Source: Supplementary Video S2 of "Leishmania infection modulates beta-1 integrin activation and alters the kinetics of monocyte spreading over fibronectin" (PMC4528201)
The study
The authors culture human peripheral blood monocytes with or without the parasite Leishmania amazonensis and compare how the cells interact with surfaces coated with fibronectin, a connective tissue protein.

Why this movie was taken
It is the infected condition; Video S1 is the uninfected control. Monocytes were incubated with promastigotes (2 or 10 per monocyte; which ratio was used here is not stated) for 16–18 h, washed, and dispensed at 37 °C onto a fibronectin-coated coverslip. Live, unstained cells were filmed by interference reflection microscopy (63×, NA 1.25), a single greyscale view at the glass surface. Grey level reports the distance between membrane and glass: very close contact generally looks dark against the grey background, and more distant membrane looks brighter or fringed. Parasites are not labelled. The methods give one image per second for 15 min after cells were added; the file has 739 frames. No clock or scale bar is printed.

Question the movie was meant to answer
How does the contact between a monocyte cultured with Leishmania and the fibronectin surface change over time, in area, shape and stability?

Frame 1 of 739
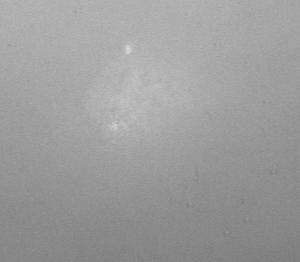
The system is a human monocyte meeting fibronectin, a matrix protein it would encounter after leaving the blood. Monocytes normally bind fibronectin through β1 integrins, chiefly α5β1 and α4β1. Bound integrins cluster and link to actin through talin and other adaptors, while actin polymerisation pushes the membrane outward, so a settling cell turns a few touching points into a broad, anchored footprint. These monocytes spent 16–18 h with Leishmania amazonensis promastigotes, which phagocytes engulf and which then live as amastigotes inside a vacuole. The experiment asks whether that exposure changes how the contact forms, spreads and holds, which could affect whether an infected cell stays in tissue or travels. Parasites are unlabelled, so this frame cannot show whether this particular cell is infected.

At this moment, the monocyte has probably not yet made close contact. A diffuse bright haze suggests a cell body hovering above the coated glass, but there is no dark patch beneath it and no sharp margin of a spreading lamella. Two small bright spots lie at the edges of the haze; they could be protruding membrane, reflective granules or debris, and one frame cannot separate these. The surrounding surface shows no cell contact, giving a baseline for any footprint that follows.

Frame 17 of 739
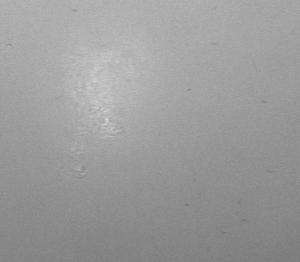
The monocyte is still loose above the fibronectin, but part of its underside is probably coming within range of the glass. The haze under the cell body shifts sideways while the specks on the coverslip stay almost in place, so the cell is drifting or rolling, not held by firm adhesions. Over the same interval, fine bright and dark texture develops at the end of the cell where one of the first bright spots lay. Its pattern differs at each moment, as expected of membrane folds or microvilli moving up and down near the surface before enough integrins bind to hold them. The specks also sharpen, so refocusing may account for some of the new detail.

The other bright spot fades, which argues against a stable anchor there. A separate small fringed patch appears beyond the textured end; it could be the tip of a protrusion, a free parasite or debris. No broad dark footprint has formed, so spreading has not visibly begun.

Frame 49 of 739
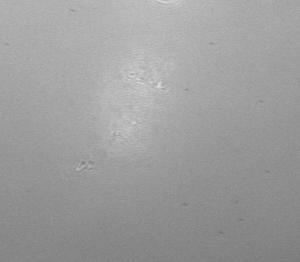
The monocyte is still shifting over the fibronectin, and its underside now approaches the glass in two places. The haze moves sideways well beyond the coverslip specks, while fine texture, previously at one end, appears near the opposite end too and keeps changing pattern. Membrane folds are probably coming within range without enough engaged integrins to hold them. No broad, dark footprint has formed.

The small patch beyond the first textured end moves much less than the cell body, though it changes shape and creeps the same way. A faint streak briefly seems to join the two, so a thin protrusion touching the glass could be slowing that end. An independent parasite or debris remains possible, and focus drift affects how clearly the link shows.

Meanwhile, a rounded, ringed body, first accompanied by an irregular patch, enters and nearly leaves the field without settling. It travels roughly opposite to the monocyte, so one uniform flow is unlikely to explain both movements. It may be a loose cell or a particle; its identity is unclear.

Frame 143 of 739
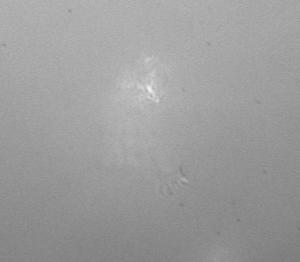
The monocyte is testing the fibronectin repeatedly without holding on. At the first textured end, beside the small patch, a rounded part of the underside apparently dips toward the glass: concentric fringes form around a centre that turns from dark to bright, then fade until no rings remain. Such rings fit a convex surface whose height changes by a fraction of a wavelength, perhaps a bleb or bulge that withdrew before integrins secured it. A separate round body passing beneath the cell could look similar.

The opposite, second textured end now stays roughly in place while its pattern keeps changing and brightens into a few patches, so weak tethering there is possible, but no broad dark footprint has formed. Focus also shifts by the last frame, which may exaggerate the loss of fine texture.

The small patch creeps toward the cell and disappears, weakening my earlier idea that it was a tip slowing that end. Another fringed structure appears off the opposite flank and changes from rod-like to ribbed, possibly a protrusion or a loose parasite.

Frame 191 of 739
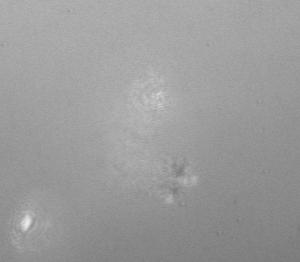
The monocyte is probably making its first close, though unstable, contact with fibronectin off the flank. The ribbed structure there widens into a lobed patch that stays in place while its pattern keeps changing, and by the end it contains dark areas beside bright lobes. Dark areas fit membrane very near the glass, where integrins could bind, and bright lobes fit membrane still lifted. This breadth makes a single parasite less likely than my earlier note allowed; a protrusion fits better, though a second cell settling alongside remains possible. Focus drift prevents reading the darkness as a measured gap.

Contact is not strengthening elsewhere. The second textured end loses its bright patches to fine, shifting texture, and faint rings return at the first textured end, then fade, as if the underside dipped again without being held.

Two other bodies drift through, while the monocyte stays nearly in place. That is consistent with weak tethering, but they may be riding higher in moving fluid.

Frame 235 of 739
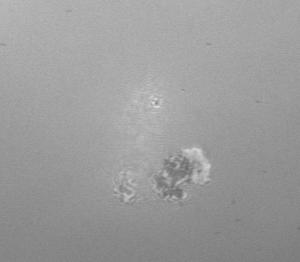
The monocyte has probably now secured its first lasting foothold on fibronectin and begun to spread from it. The flank patch I called unstable holds its position and fills in: scattered dark areas merge into a broad, mottled footprint crossed by winding bright gaps. Membrane there is probably close enough for integrins to bind and cluster, while folds between the bound areas stay lifted. Its persistence through focus shifts makes it a real gain in contact.

Late in the interval, a broad bright lobe pushes out from the footprint's outer side, away from the cell body. This is probably a lamella driven by actin polymerisation, running ahead of close adhesion, although a lifted ruffle would look similar.

At the end where rings came and went, a bright ringed spot appears and this time persists, becoming a patch of convoluted folds without much dark contact. The second textured end retains only a small ringed spot. Contact is therefore growing at one side, though two neighbouring cells could also produce these separate patches.

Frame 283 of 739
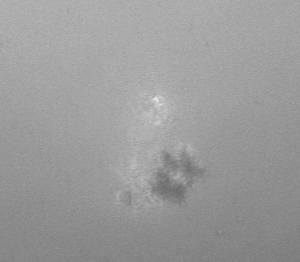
The monocyte is spreading from its foothold on fibronectin, with dark contact roughly doubling over the interval, while it reworks the edge. The bright lobe first thins into a faint, fringed sheet, as if membrane tilted away from the glass, and then disappears. It therefore behaved more like a lifting ruffle than the steadily advancing lamella I suggested. Soon afterwards, dark finger-like contact reaches into part of the ground the lobe had covered and stays there, so actin-driven protrusion may still have helped bring membrane down for new integrin binding.

The dark areas consolidate around a persistent bright central gap, where membrane probably remains lifted. Contact is thus growing but uneven, through both infilling and outward extension; softer focus at the end makes its darkness unsuitable for judging closeness.

The neighbouring folded patch creeps toward the footprint, and shifting texture now fills the space between them. This fits one cell lowering more of its underside, although two abutting cells remain possible. The second textured end regains bright folds without dark contact, so it is still not firmly attached.

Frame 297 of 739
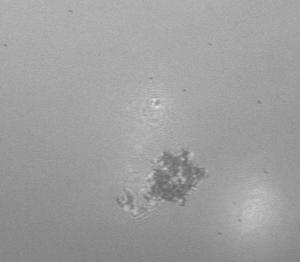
The monocyte is now filling in its foothold on fibronectin rather than widening it. The footprint's outer points stay almost where they were, so the boundary is held, while the bright central gap narrows and breaks into small spots between dark areas. Lifted membrane there is probably being drawn down as new integrins bind beside those already anchored. Restored focus sharpens the detail, but the gap keeps shrinking after that. The contact is a fine mosaic with a spiky margin, so some of the smooth consolidation I described earlier was blur.

The neighbouring folded patch gains only small, curved dark areas, with fringes at its outer edge, and its pattern keeps changing: membrane is close there but not broadly secured. The second textured end is reduced to a small ringed spot.

A diffuse haze enters and moves toward the footprint, probably another cell body above the glass. It has no dark contact, so it is not yet adhering.

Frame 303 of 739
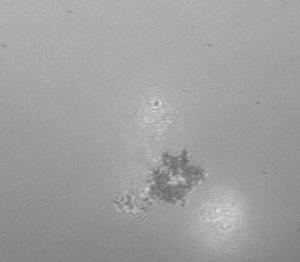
The anchored monocyte is keeping its hold on fibronectin while its underside remains mobile, and a second cell is probably descending beside it. The haze draws steadily closer to the footprint and gains fine, shifting texture, then faint parallel fringes on its near side. Membrane folds there are probably coming within range of the glass, much as the first cell looked before it attached. No dark contact has formed, so the newcomer is still moving freely; drift in the medium explains its approach as well as attraction between the cells would.

Within the footprint, the points of the margin barely move, but the bright spots at the centre rejoin into a wider gap. The infilling I described was therefore not lasting: membrane there probably lifts again because few integrins hold it, though softer focus may merge some spots. The folded patch's curved dark areas break into small dots, so its contacts also remain transient. The ringed spot at the second textured end persists, with fine texture spreading beside it but no dark contact.

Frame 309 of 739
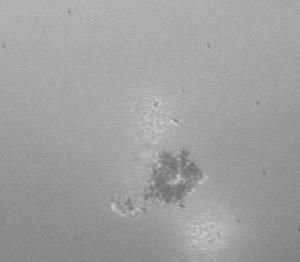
The anchored monocyte keeps its foothold on fibronectin and fills it in again, mostly within its existing boundary. The outer points of the footprint barely move, while dark contact closes much of the notch facing the second textured end and the central gap shrinks without disappearing. Membrane between anchored areas has probably been drawn down as neighbouring integrins bind, although earlier infilling reversed and a focus shift softens the pattern.

The folded patch loses many of its dark dots and gains a bright rim on its far side, so membrane there is probably lifting. On its near side, mottled contact extends from the footprint toward it. At the second textured end, a small dark-and-bright spot appears and persists beside the ringed one, perhaps a microvillus tip or a particle.

The second cell glides past without attaching, so its earlier approach looks more like drift than attraction. It leaves no membrane on the fibronectin: the dark speck uncovered as it moves off is coverslip debris already visible before it arrived.

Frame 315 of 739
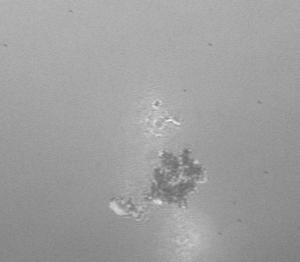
The anchored monocyte keeps its overall footprint on fibronectin while opening up its interior and lifting membrane around the edge. The central gap spreads into a network of small bright spots toward the folded patch and the second textured end, and the notch partly reopens, so the latest infilling is again being reversed. Patches of underside are probably peeling off between anchored spots as actin reorganises and weakly bound integrins let go, although sharper focus exaggerates the mottling.

The bright rim at the outer point broadens, and bright spots appear late elsewhere on the margin, one facing the folded patch, probably small ruffles or blebs. The folded patch's far rim also swells into a bright lobe, consistent with further lifting.

At the second textured end, the small spot lengthens into a kinked bright line, making a simple particle less likely. It could be a membrane fold, a filopodium or a parasite flagellum. The second cell passes by, losing texture without making dark contact.

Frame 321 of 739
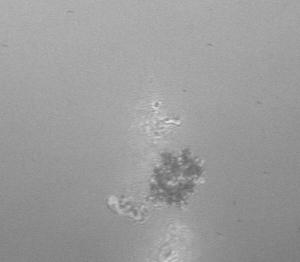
The anchored monocyte is drawing its lifted margin back onto fibronectin without enlarging its footprint much. The bright spot facing the folded patch fades first, and mottled dark contact then occupies that edge. The outer rim shrinks to small spots, so these were brief ruffles or blebs rather than the start of peeling. Inside, the scattered network contracts to a curved central gap and the notch partly fills. Neighbouring integrins are probably recapturing loose membrane, although softer focus smooths the mottling.

The folded patch's bright lobe narrows to a small rounded end, while winding dark bands become clearer along the rest. Membrane there is probably settling closer, but it still lacks broad contact. At the second textured end, the kinked line straightens and looks doubled while staying in place, which fits a membrane fold better than a beating flagellum, with defocus possibly adding to the doubling.

The passing cell regains coarse texture as it drifts on, so its underside has probably dipped again without attaching.

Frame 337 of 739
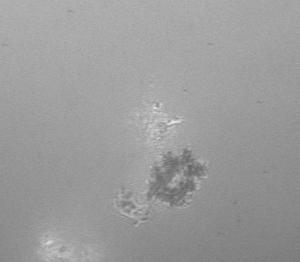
The anchored monocyte is redistributing its contact on fibronectin more than expanding it. The central gap lengthens and stays open, giving the footprint a ring-like form, while dark contact advances slightly onto ground where the outer rim was lifted. Integrins are probably holding best near the margin while the centre lifts again. A bright indentation also opens on the flank facing the folded patch and then largely closes, suggesting local release and recapture, though focus changes alter the fine mottling.

The folded patch soon loses its rounded far lobe and draws that end toward the footprint. A small forked point then appears at its lower edge, probably a short protrusion or retraction fibre. Its dark bands keep rearranging, so the settling I suggested was not lasting.

At the second textured end, the doubled line becomes a single tilted streak without leaving its place, still consistent with a fold. The passing cell changes course and drifts beyond the folded patch without dark contact.

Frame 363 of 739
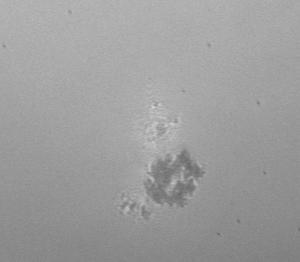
The anchored monocyte keeps its hold on fibronectin, and its footprint gains little or no ground while contact inside it keeps turning over. The central gap breaks into small spots, then reopens by the end as a branched cleft reaching toward the notch and outer flank, so the ring-like form I described is not fixed. Integrins probably hold best in patches around the margin, while actin remodelling pulls weakly bound membrane up between them. Changing focus merges fine mottling, but the cleft is too broad to be only blur.

The folded patch loses its forked point and curved far rim and shrinks to scattered spots, with a small dark area on its near side. Its contact is therefore still being made and lost, without maturing.

At the second textured end, the streak kinks and develops a bulbous tip, then mostly fades. It also broke up during a similar focus shift, so withdrawal is unproven. The passing cell leaves without dark contact; coming near the coated glass was not enough to capture it.

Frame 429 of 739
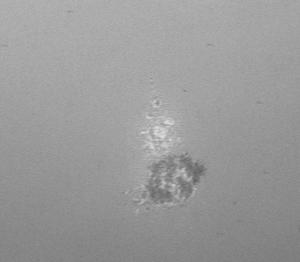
The anchored monocyte keeps its hold on fibronectin, but its close contact begins a net decline and becomes more perforated. The branched cleft first fills in, then bright spots spread through the interior and by the end join into a network; dark contact ends more than a third below its starting area. The outer point stays dark and in place and the notch partly fills, while the edge farthest from the second textured end becomes speckled and draws in slightly. Bound integrins probably still hold the margin overall, while membrane between them is released faster than it is recaptured.

The folded patch loses its dark dots and shrinks to faint folds against the footprint, so its weak contacts are probably being withdrawn.

At the second textured end, the streak returns in its old place, so its earlier fading was not withdrawal; it later gives way to a bright oval spot. Rings form around a centre that turns from dark to bright, dark and bright again, fitting a rounded underside bobbing near the glass, though refocusing may contribute. No dark contact follows. This separate rounded base strengthens the possibility of a second, unattached cell beside the anchored one.

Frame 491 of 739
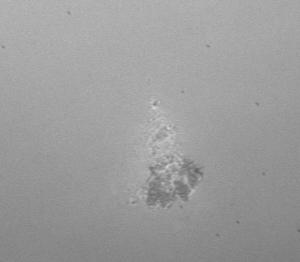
The anchored monocyte keeps its foothold on fibronectin but loses close contact along the edge facing the second textured end. That edge was mostly dark; it becomes speckled and finally opens into a bright mottled band, so weakly bound membrane there is probably lifting. Toward the opposite edge, dark contact consolidates into blocks with a bright cleft between them. A small bright bulge appears on that margin and then vanishes, leaving dark contact close by, which fits a brief bleb or ruffle. The outer point hardly moves, so contact is redistributed with little net spreading.

At the second textured end, the rounded underside's bright centre persists, fades late, and gives way to a small dark-grey patch in the same place. Membrane has probably dropped closer to the glass, but its earlier bobbing also gave dark centres and focus has sharpened, so this is not yet an adhesion.

The folded patch brightens briefly beside the footprint, then dwindles to small spots, still without a lasting hold.

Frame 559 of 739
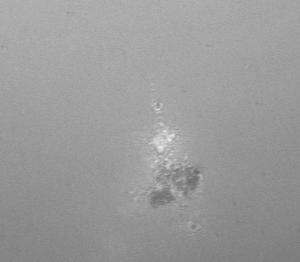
The anchored monocyte first redistributes its close contact, then loses part of it, and its hold on fibronectin becomes concentrated in two patches. Dark mottling fills much of the earlier cleft and joins the blocks along the edge opposite the second textured end, but the edge facing that end lifts further, so there is no net regain. A bright lobe swells briefly at the outer point and disappears, probably a ruffle or bleb. A bright gap then cuts through the dark band and widens, leaving a compact dark block beside a larger, speckled patch. The gap is visible while coverslip specks are sharp, so blur alone did not create it. Dark contact ends the interval reduced by about two fifths, suggesting that weakly bound integrins released under actin-generated tension while the two patches held.

At the second textured end, the dark-grey patch dissolves into texture, then becomes a bright cluster. The membrane's earlier approach therefore did not mature into adhesion. The folded patch remains faint.

Beyond the receding edge, a faint arc appears and becomes a small ring in nearly the same place: perhaps a rounded protrusion, parasite or particle nearing the glass, without a visible link to the cell.

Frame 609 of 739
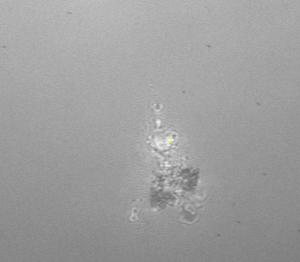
The anchored monocyte is partly rejoining its two footholds on fibronectin while its underside, or something beside it, probes beyond the receded edge. The bright gap stays open at first; then mottled dark contact bridges it on the side facing the folded patch. Meanwhile the larger patch's interior becomes more speckled, leaving its darkest contact near the outer point. Integrin-bound membrane is therefore probably being redistributed again, with little net spreading.

The small ring beyond that edge widens into a changing, lobed body with a bright rim and grey centre, and fringes now approach the footprint. This makes an inert particle less likely and favours a bleb or pseudopod descending, though its grey centre is not yet secure contact. A second faint ring later appears on the folded patch's side and narrows into a two-lobed shape; a protrusion or parasite remains possible.

At the second textured end, the bright cluster resolves into a rounded, rimmed base without dark contact, so that underside still lacks a lasting hold. Another body passes by without attaching.

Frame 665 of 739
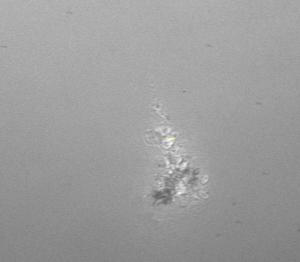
The anchored monocyte is losing much of its close contact with fibronectin and now relies mainly on one foothold. The outer point, until now among its steadiest regions, breaks from a dense dark patch into fragments, and the edge facing the folded patch becomes speckled. The compact block also shrinks, but stays darkest and develops a finger-like margin, joined to the fragments by a ragged dark band. Integrins there probably still hold while contraction pulls weaker membrane away. Contact is lost progressively through several focus changes, so blur is not the sole cause.

At the outer point a bright bulge swells, then becomes a rimmed lobe, with a small ring beside it; both fit blebs or ruffles on releasing membrane. The grey-centred lobed body and the two-lobed ring fade without adhering, so the probing I described secured nothing.

At the second textured end, the rounded base dissolves into shifting folds, still without dark contact. A thin kinked line now reaches from it away from the footprint, toward the long-standing ringed spot at that end, perhaps a filopodium, fold or flagellum.

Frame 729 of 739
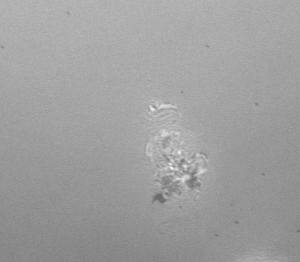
The anchored monocyte keeps shrinking its main foothold on fibronectin but regains a second one, so relying on one was temporary. The compact block shrinks mostly early to a small, very dark wedge that then holds still, while the contact behind it becomes paler and mottled. At the outer point, fragments gather into a dark patch beside a bright cleft. Strongly bound integrins probably hold these two places while membrane between them lifts. The small ring there fades and a bright crescent appears, later curling into a broad rim: probably a ruffle or bleb lifting from the edge.

At the second textured end, the kinked line thickens into a sinuous band, and a thin tail briefly extends beyond the ringed spot it leads to. The band gives way to a bright arc with parallel fringes, fitting a sloping membrane sheet, although the earlier body-and-tail form could be a promastigote. The rounded base regains a grey centre, but similar approaches never matured. A new haze entering nearby is probably another unattached cell.

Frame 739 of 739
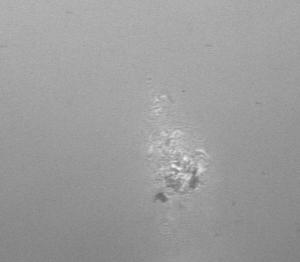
The anchored monocyte ends the movie still holding fibronectin, but its strongest foothold is becoming isolated. The dark wedge stays in place while the mottled contact behind it draws back, leaving a grey gap where the two had been joined. Integrins probably still grip at the wedge as actin-driven tension lifts the weaker membrane beside it. The dark patch at the outer point narrows and lengthens but also persists. Focus softens late, so lost fine texture is not evidence of release, although the wedge remains distinct.

At the second textured end, the arc and ring shorten and break into spots, and the rounded base's grey centre fades, so again no adhesion matured there. The new haze leaves without attaching.

Overall, contact began with repeated touches, spread to a broad but perforated footprint that peaked near mid-movie, then fragmented and fell to about a tenth of that peak, so the spreading was not sustained. Whether that reflects infection requires comparison with uninfected cells, because no parasite can be confirmed inside this one.

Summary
Monocytes normally grip fibronectin through β1 integrins. Clustered, actin-linked integrins hold membrane against the glass, while actin polymerisation extends it and contraction can pull weakly bound areas away. Interference reflection reports membrane-to-glass distance, not these molecules, so their roles here are inferred.

Times are frame numbers; at one distinct image per second, the file would span about 6 minutes. From frames 1 to 143, the monocyte hovered and touched without lasting contact. A patch appeared on its flank by frame 191 and became a mottled footprint by 235. Dark contact then roughly tripled to a peak around 340–365, while the interior repeatedly opened and refilled and brief bright ruffles or blebs formed at the edge. From about 365 it declined: nearly 40% of the peak was gone by 429, about 70% by 559, when contact was concentrated in two patches, and about 90% by 739, when a small dark wedge and a narrow patch remained. Over the same time the haze of the cell body faded from its first position and brightened beside the footprint, so the body was probably drawn toward its foothold. The neighbouring folded patch never adhered firmly, and passing bodies did not attach.

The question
The movie answers partly. Contact area rose from none (frame 1) to a peak near 350, then fell almost continuously to about a tenth of that peak. Shape went from a mottled patch (235) to a spiky mosaic (297), a perforated footprint (429), two patches (559) and separate remnants (739). Stability was local: the outline held its place from about 285 to 429, but contacts within it turned over, and even the steady outer point fragmented by 665 before partly recovering.

In the uninfected control (Video S1), one cell enlarged a compact dark footprint almost to the end, and its neighbour, which started by hovering, reworked its contact but still kept a broad one. Earlier work reports that 6–24 h with *Leishmania* lowers adherence of human monocytes to matrix proteins such as fibronectin, through impaired integrin regulation [PMC4143564]. The contrast fits that, but one movie per condition cannot show that infection caused it. Focus drift and haze above the footprint affect darkness, two abutting cells may be present, and infection of this cell is unconfirmed.

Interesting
First, one wedge stayed very dark, though it shrank, while the contact around it withdrew (frames 665–739). It could be a stronger integrin cluster or a remnant resisting contraction. I am fairly confident it persisted, but not of its composition. Live paxillin or vinculin imaging in TIRF, with β1-blocking antibody or a myosin inhibitor, would test this.

Second, the rounded base at the second textured end repeatedly neared the glass without lasting adhesion, close to a firmly attached footprint (363–739). One cell may hold integrins unevenly, or a second cell may be less adhesive. I am confident that no adhesion lasted, but unsure about cell identity. Membrane dye with confocal sections would show whether they are one cell, and active-integrin staining would compare them.

Third, a kinked bright line appeared there by 315, and a thin line leading to the ringed spot at about 649–729. Either could be a fold, a filopodium or the flagellum of a promastigote that survived washing. Confidence is low. Fluorescent parasites and an actin marker would separate these.

